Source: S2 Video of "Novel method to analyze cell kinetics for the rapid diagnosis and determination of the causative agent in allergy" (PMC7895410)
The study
The authors test an assay (HiSAT) that films human cells in a gradient of a patient's serum, or of culture supernatant from lymphocytes given an antigen, and measures velocity and distance travelled with ImageJ.

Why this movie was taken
It is one of five serum-test movies (a PHA-supernatant positive control and patients P3 to P6). Here the sample is serum from patient P3, who had severe eosinophilia. The filmed cells are a granulocyte-rich layer from the blood of a volunteer without allergy. They are unlabelled and seen by transmitted light, so colour reports no marker. Single panel from an EZ-TAXIScan chamber: cells are loaded in the lower well, serum is added to the upper well, and the observation area between them is 4 µm deep with a 250 µm gradient. The methods give images every 2 min over 240 min; the file has 25 frames and no printed clock, so its exact interval and span are unsure. No scale bar. The paper does not name the individual cell types in view.

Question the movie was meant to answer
How do the cells behave over time in a gradient of this patient's serum?

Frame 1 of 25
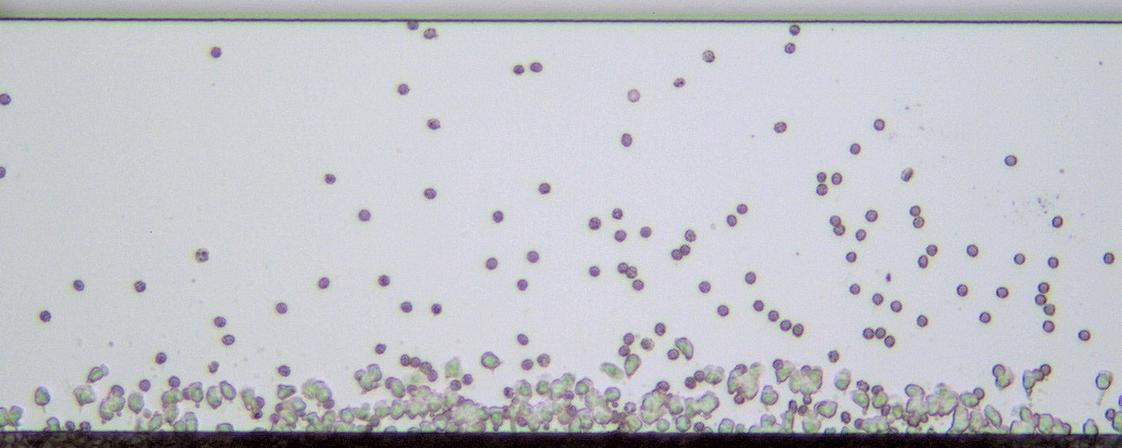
Human granulocytes from a non-allergic donor sit at the start of a shallow channel, with serum from eosinophilic patient P3 diffusing from the far well. Granulocytes normally sense chemoattractants such as C5a, chemokines or lipid mediators through G-protein-coupled receptors; the side with more bound receptor builds an actin-rich front, while myosin contracts the rear. The experiment asks whether this serum, whose active factors are unknown, makes them crawl, how fast, and whether up the gradient.

Two populations are visible. The larger, pale, irregular cells are probably granulocytes, mostly neutrophils with some eosinophils, spread wide because the 4 µm gap is thinner than their bodies. They are packed along the loading edge, many in clumps. The small, round, dense cells scattered up to the serum side are probably leftover red cells: if the channel spans 250 µm, they measure about 6–7 µm, and a few have speckled, possibly crenated surfaces. Red cells cannot crawl, so loading flow probably carried them there, and they should serve as markers of drift.

The granulocytes have barely entered the channel, yet several at the front of the band are already elongated or wedge-shaped. That suggests early polarization, although squeezing could also deform them; one frame cannot show movement.

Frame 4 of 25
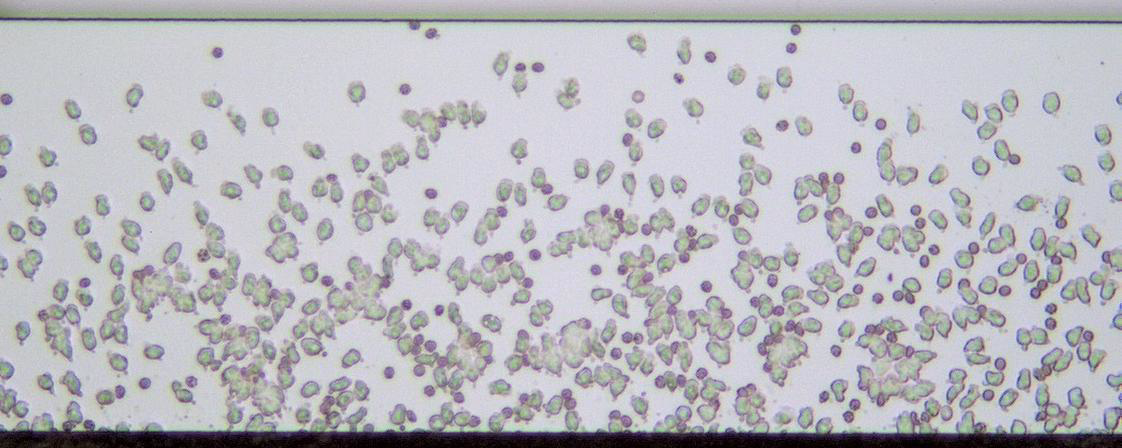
The granulocytes are now migrating strongly up the serum gradient, with more cells entering from the loading well behind them. The front advances about a quarter of the channel per frame, and the leaders have almost reached the serum side. That is about 60 µm per frame, or 6 µm/min if 25 frames cover 240 min; a 2-min interval would give about 30 µm/min, unusually fast for neutrophils.

Red cells ahead of the front keep their positions, so flow cannot explain the advance; those within the crowd are displaced, probably pushed or dragged by passing granulocytes.

Many single cells have a broad front toward the serum and a small knob or tail behind, probably a uropod retracted by myosin. This shared polarity favours chemotaxis over random crawling, although crowding behind also favours outward spread, and the attractant remains unknown. Clumps persist mainly behind the leaders, perhaps held by integrin adhesion, and change shape as their members move.

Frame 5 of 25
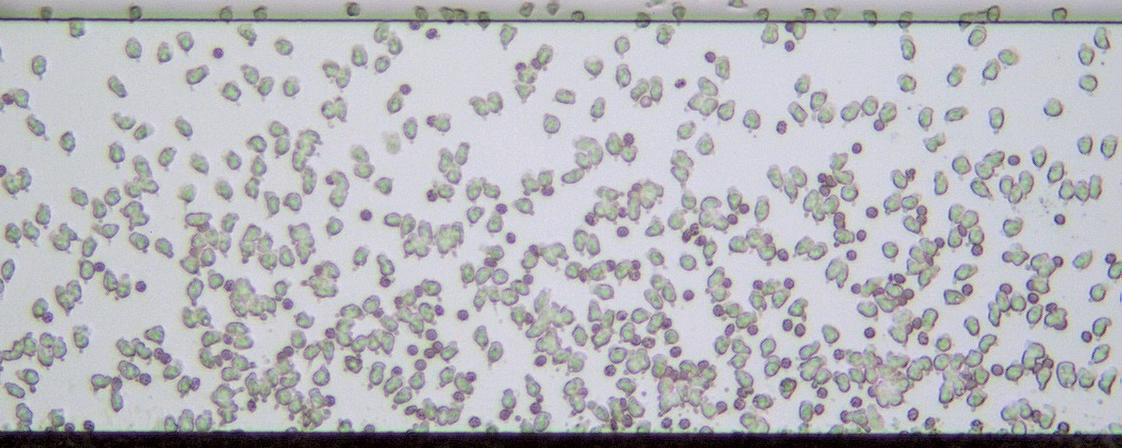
The fastest granulocytes have now crossed the whole gradient: about two dozen lie beyond the serum-side edge, where frame 4 showed almost none. There they look rounder and smaller, probably because the space deepens and they are no longer pressed flat. Their arrival means the front can no longer be used to measure speed.

Behind them the population has spread through the channel, while the loading side stays well stocked, so the response reaches many cells and not just a few leaders. Most single cells still carry their knob or tail toward the loading well, even in the less crowded region near the serum. Persistent polarity there favours a chemical cue over pressure from behind, though contact with neighbours could still contribute.

Several large aggregates have loosened into pairs and small groups, suggesting that crawling traction can overcome weak cell–cell adhesion. Isolated red cells near the serum side hold their places, again arguing against flow.

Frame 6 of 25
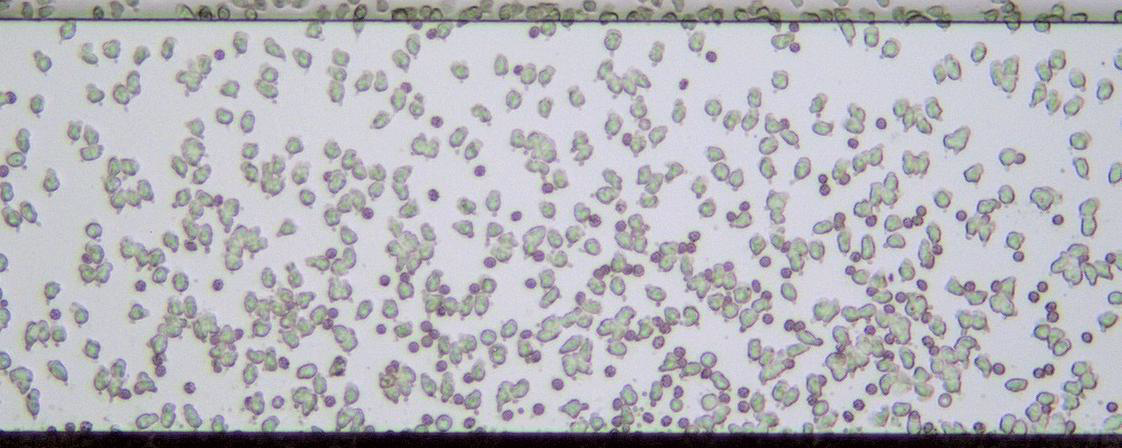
Granulocytes are now crossing the gradient in bulk and collecting at its serum end: the scattered cells beyond that edge have become an almost continuous, overlapping row. They stay close to the edge, perhaps because the directional cue weakens once they reach nearly uniform serum, or because the deeper well gives less surface to grip.

Behind them, the cells spread more evenly along the channel and the crowd near the loading well thins, so departures there now probably outpace new entry. Most single cells still point their broad front toward the serum and trail a knob or short tail, so the polarity outlasts the easing of crowding, which further weakens pressure from behind as its cause.

Granulocytes still travel in pairs and small clusters, so loosening is only partial. Some red cells touch granulocyte rears, one apparently by a thin tether, which suggests occasional dragging; isolated red cells near the serum side have barely moved.

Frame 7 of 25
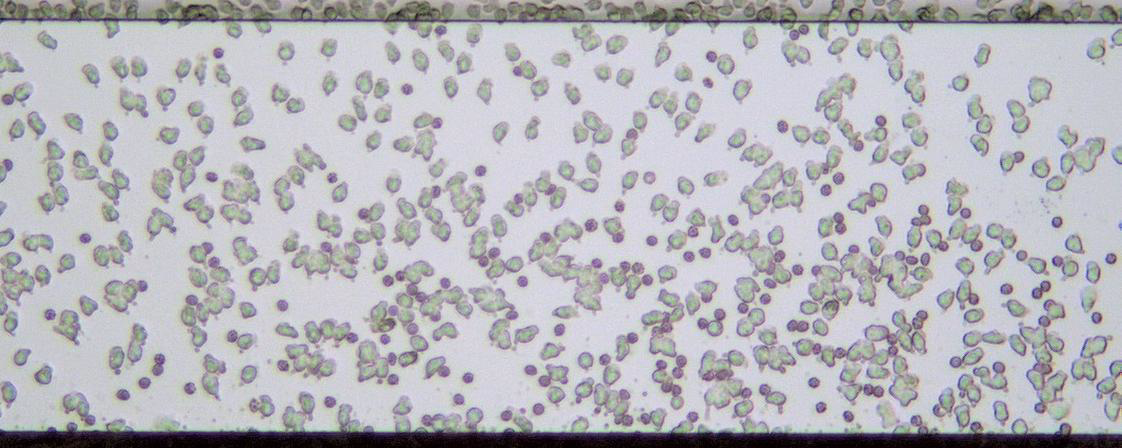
The granulocytes are now turning over in a nearly steady stream: they leave at the serum end about as fast as others follow, so the channel stays about equally full. The pile beyond the serum-side edge has thickened to about two overlapping cells in places, while the crowd is still densest between mid-channel and the loading side, much as in frame 6. Supply is uneven, however: one stretch of the loading edge has lost much of its row of granulocytes, while the rest is little changed. Each cell moves farther than the gap to its neighbours, so individual speeds cannot be read from these two frames.

Single cells near the serum still trail a knob or short tail toward the loading well. Their polarity therefore remains aligned, probably because enough of a gradient persists to keep actin assembly at the front and myosin contraction at the rear.

Mid-channel clusters persist but have changed shape and membership, suggesting that contacts form and break as cells crawl. Red cells increasingly lie alone where granulocytes have moved on; several isolated ones near the serum side have not shifted, while some within the traffic have.

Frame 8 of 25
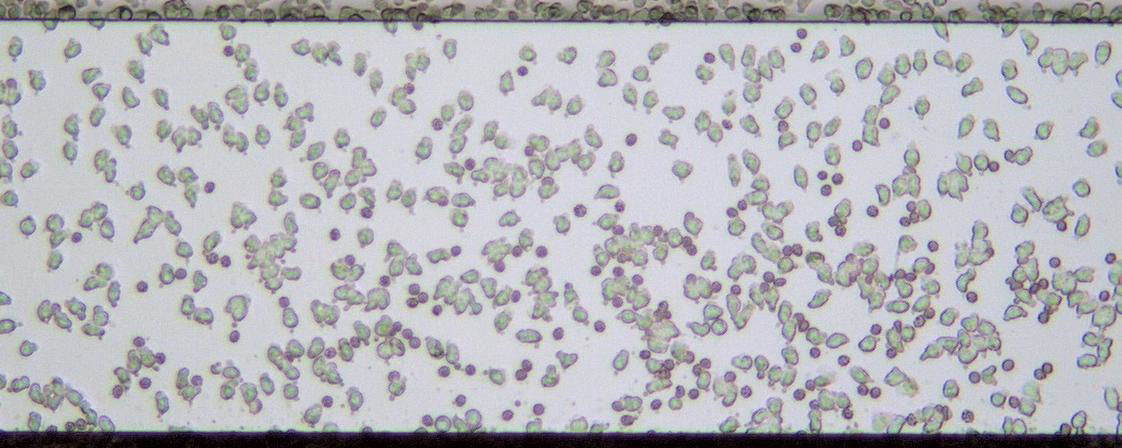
The granulocytes keep migrating toward the serum, and their entry from the loading well is patchy. Fresh cells, including a cluster, now sit along the stretch of loading edge that was nearly bare in frame 7, while the rest of that edge has thinned. The loading-side crowd as a whole is a little sparser, so departures there probably outpace new entry overall, even as local bursts refill single stretches. The row beyond the serum-side edge remains crowded.

Near the serum, most single cells still trail a knob or short tail toward the loading well. Mid-channel polarity is looser: several cells lie oblique or sideways to the gradient. They may be steering around neighbours, or their cue may be weakening or distorted by the crowd; two frames cannot decide.

The mid-channel clusters have regrouped again, and red cells among them have been rearranged, whereas several isolated ones near the serum shifted only slightly. That still fits local pushing or dragging better than flow.

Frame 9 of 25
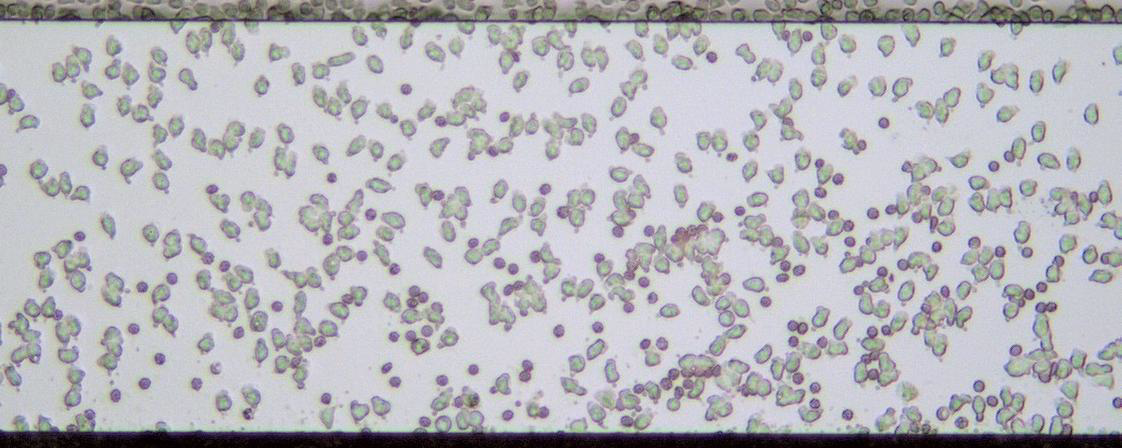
The granulocytes keep moving toward the serum, but their supply is now patchy. Along part of the loading side they have moved on and left mostly lone red cells, while elsewhere clumps of granulocytes still crowd the edge. Loading density or clumping in the well probably sets this pattern, since the channel near the serum stays populated along its width and the row beyond that edge remains packed.

Mid-channel, nearly every granulocyte has changed place, yet a touching trio of red cells among them has held its position and arrangement. That is strong evidence against flow, and it shows that traffic does not displace every red cell. One dense knot of red cells and granulocytes seems to have shifted serumward, probably hauled by its crawling members, though I cannot confirm it is the same knot.

Many single cells still trail a knob toward the loading well; others lie obliquely, often beside neighbours. The directional cue therefore probably persists, with contacts causing local detours.

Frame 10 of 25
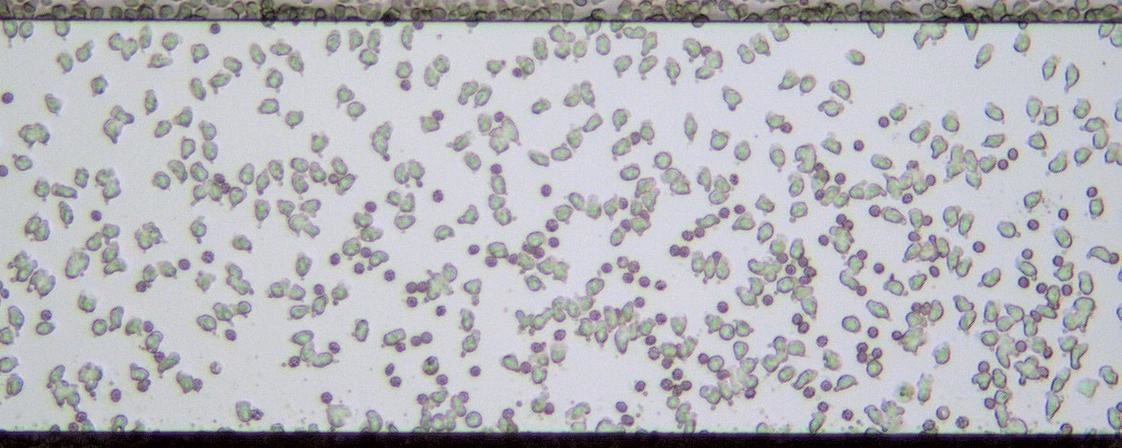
The granulocytes are crawling out of their mixed clusters with red cells and leaving them behind. The large mid-channel knot from frame 9 has come apart: its granulocytes have moved off or rearranged, while small groups of red cells lie close to where they were trapped. Nearer the loading well, granulocytes have cleared a stack of red cells, and four of these remain almost in place. Contact with red cells is therefore mostly weak enough for crawling traction to break, probably because it is passive sticking or crowding. This tempers my suggestion that the knot was being hauled serumward; other nearby red cells have shifted slightly, so local pushing or dragging still occurs.

The loading edge holds fewer granulocytes, particularly around its middle, so entry has probably slowed there, though an earlier lull was temporary. Many single cells still trail a knob toward the loading well, and the serum-end row stays packed, which fits continued directed migration.

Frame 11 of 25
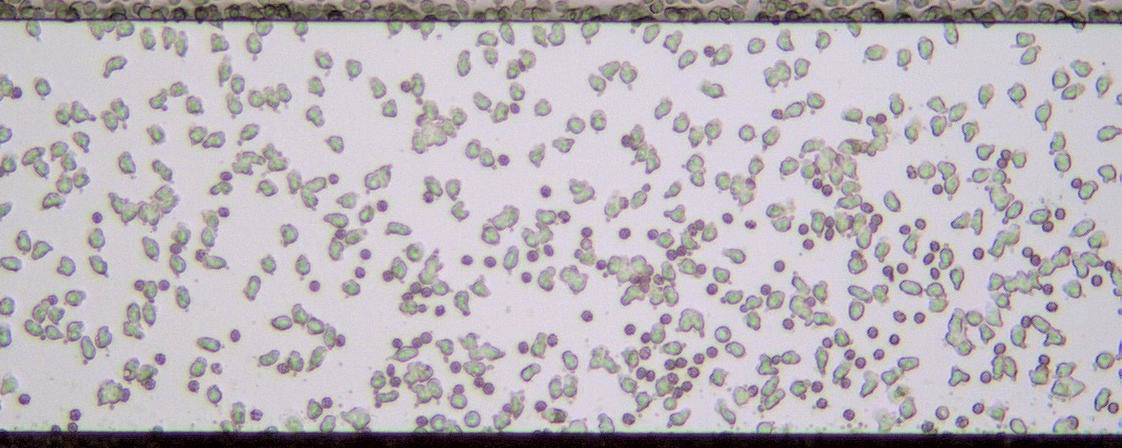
The granulocytes keep crawling toward the serum, and their clusters form as well as break up. At mid-channel, granulocytes have gathered around a loose group of red cells that lay almost free in frame 10; several of those red cells now seem to overlap in a dark heap at the centre of a new knot. Granulocytes arriving from the loading side probably ran into them and swept them together. So the break-up I described in frame 10 was one phase of a cycle of catching and release, not lasting dispersal. Whether the contact is adhesion or simple obstruction cannot be told here.

Nearby red cells have shifted by small amounts in different directions, which fits local jostling and not a shared flow.

Several granulocytes around the knot trail their tails sideways, whereas many near the serum still point theirs toward the loading well. Traffic probably bends paths locally while the directional cue persists. Granulocytes still occupy parts of the loading edge, and the serum-end row remains packed.

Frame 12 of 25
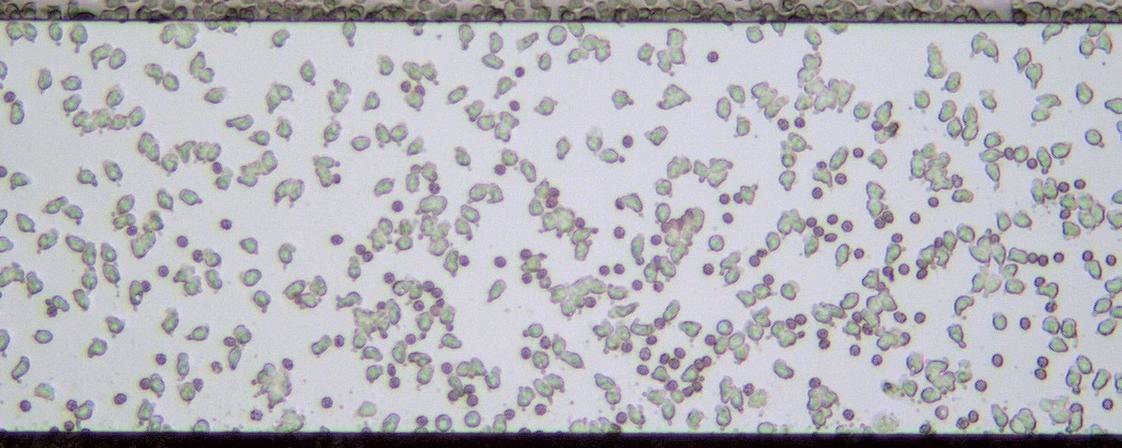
The granulocytes keep crawling toward the serum, and one of their knots has probably carried red cells with it. The dark heap at the centre of the frame 11 knot is gone from its old place, and a similar heap, ringed by granulocytes, now lies roughly 30 µm closer to the serum and displaced sideways. If it is the same knot, the combined traction of its crawling members can haul passive cargo, so I dismissed hauling too readily in frame 10.

Flow would not move one knot selectively: a nearby pair of free red cells has only separated slightly, one now touching a granulocyte, and an isolated red cell near the serum has hardly shifted.

Mid-channel granulocytes have regrouped into new chains and clumps around other red cells. Most single cells there trail their knobs toward the loading well, including where several tails pointed sideways in frame 11. The detours therefore look temporary, and a directional cue probably persists. Granulocytes still occupy the loading edge, and the serum-end row stays packed.

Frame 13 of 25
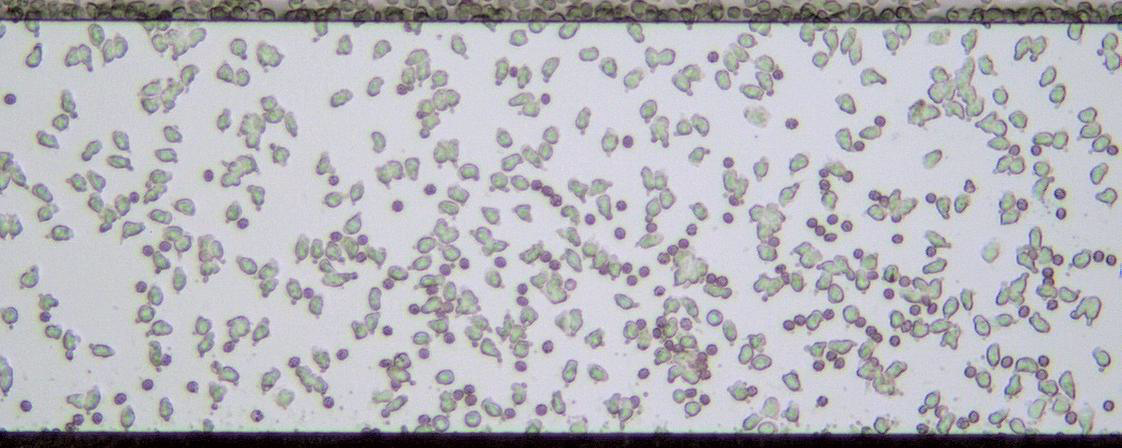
The granulocytes keep crawling toward the serum, repeatedly catching and releasing red cells. Nearer the serum, granulocytes have left one mid-channel cluster, and two red cells from it now lie alone almost where they were. Closer to the loading well, granulocytes have gathered around a loose patch of red cells to form a dense new knot, probably by running into them and jostling them together.

The dark heap of frame 12 has disappeared, and I see no clear match farther up the gradient, so my case for long-distance hauling is weaker; the heap may simply have come apart. Two red cells beside it have scarcely moved, which again argues against flow.

Toward one side of the channel, several granulocytes now point their knobs sideways or even toward the serum, whereas most trailed them toward the loading well before. They may be turning around obstacles, or the local gradient may be weakening; one interval cannot separate these. Granulocytes at the loading edge look somewhat sparser, while the serum-end row stays packed.

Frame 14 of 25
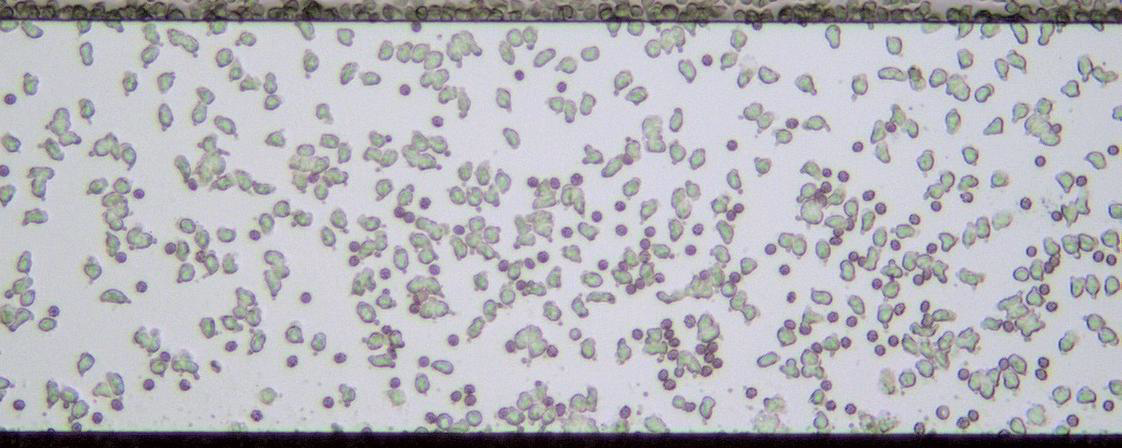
The granulocytes are still streaming toward the serum, but more slowly than in the first wave: over about the last six frames the group has advanced roughly 40 µm per frame, against nearly 60 µm at first. Crowding, a shallower gradient or receptor desensitization could each slow them. On the side where several cells pointed sideways in frame 13, a small majority again trail a knob or short tail toward the loading well. The recovery is slight, so it only hints at temporary detours around neighbours; a few cells there still lie sideways or reversed.

In that region, a loose group of five red cells has been broken up: granulocytes now occupy its place, and a small dark heap sits among granulocytes just serumward, next to red cells that have hardly moved. The heap probably includes some of the displaced cells, which would mean pushing over a cell length or two, not long-distance hauling.

The knot nearer the loading well has partly opened. Granulocytes have left or shifted, exposing red cells close to where they were trapped, so release follows capture again. Granulocytes still occupy parts of the loading edge, and the serum-end row remains packed.

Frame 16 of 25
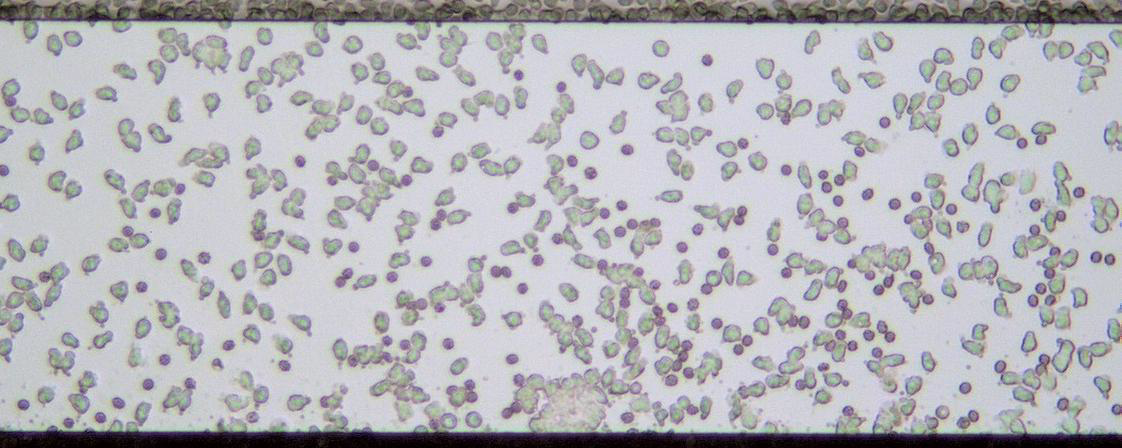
Granulocytes still crawl toward the serum, but some near the loading edge have gathered into a compact aggregate. A loose cluster there first became a broad mass with blurred cell borders, then a grainy core about 40–50 µm across, flanked by granulocytes. Unlike the mid-channel knots, it has persisted without breaking up. Elsewhere, neutrophils swarm around damaged or dying cells, using relayed signals such as LTB4, and this could be an early swarm. Clumped cells, platelets or debris emerging from the well would look similar, and I cannot see cells from farther up the channel turning back toward it.

In mid-channel, a small heap of red cells has stayed within about a cell length of its place while the granulocytes around it changed, again favouring catch and release over hauling. Several granulocytes nearby trail knobs sideways or serumward, so polarity is mixed there. Many near the serum still trail theirs toward the loading well, and the serum-end row stays packed, so the directional response probably continues.

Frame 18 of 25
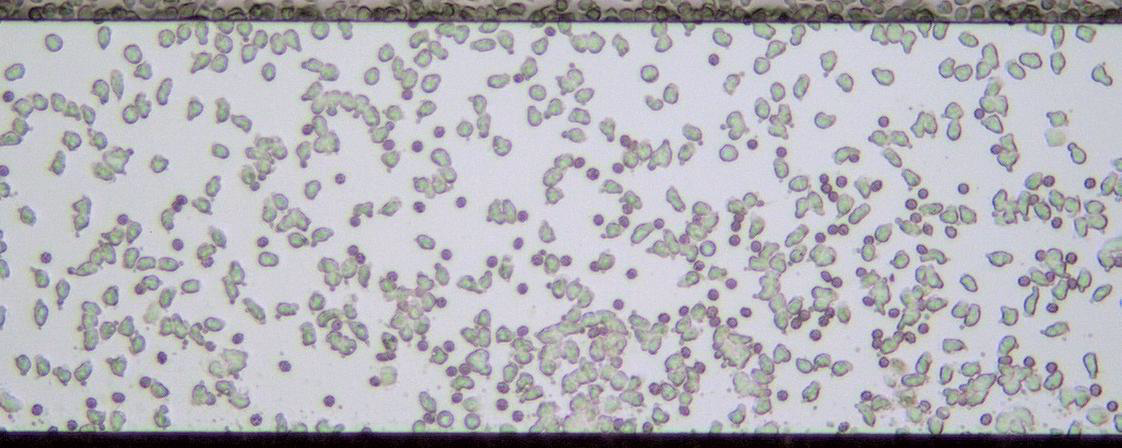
Granulocytes are leaving the compact aggregate at the loading edge. Its grainy core first shrank as cells with scalloped borders spread around it, and it is now a loose crowd reaching roughly a third of the way toward the serum, with only a pale remnant at the edge. This corrects my view that it resists breakup, and it weakens the swarm idea: nothing is seen converging on it, and its members appear to rejoin the outward stream. It was more likely a clump that emerged from the well, its adhesions giving way to crawling traction.

Mid-channel, granulocytes have closed around three loose red cells to make a new knot, while a free red cell beside it has held its place; a nearby pair moved about 14 µm serumward, again suggesting local pushing.

Near the serum, granulocytes are beginning to lose their polarized shape: only about two in five single cells now show a clear knob or tail, against about three in five in frames 8–14, and more of them are round. They may be adapting to high attractant, or sensing little gradient there. A few pale, faintly outlined bodies may be damaged or extremely flattened cells; one near the serum advances far less than its neighbours. The serum-end row stays packed.

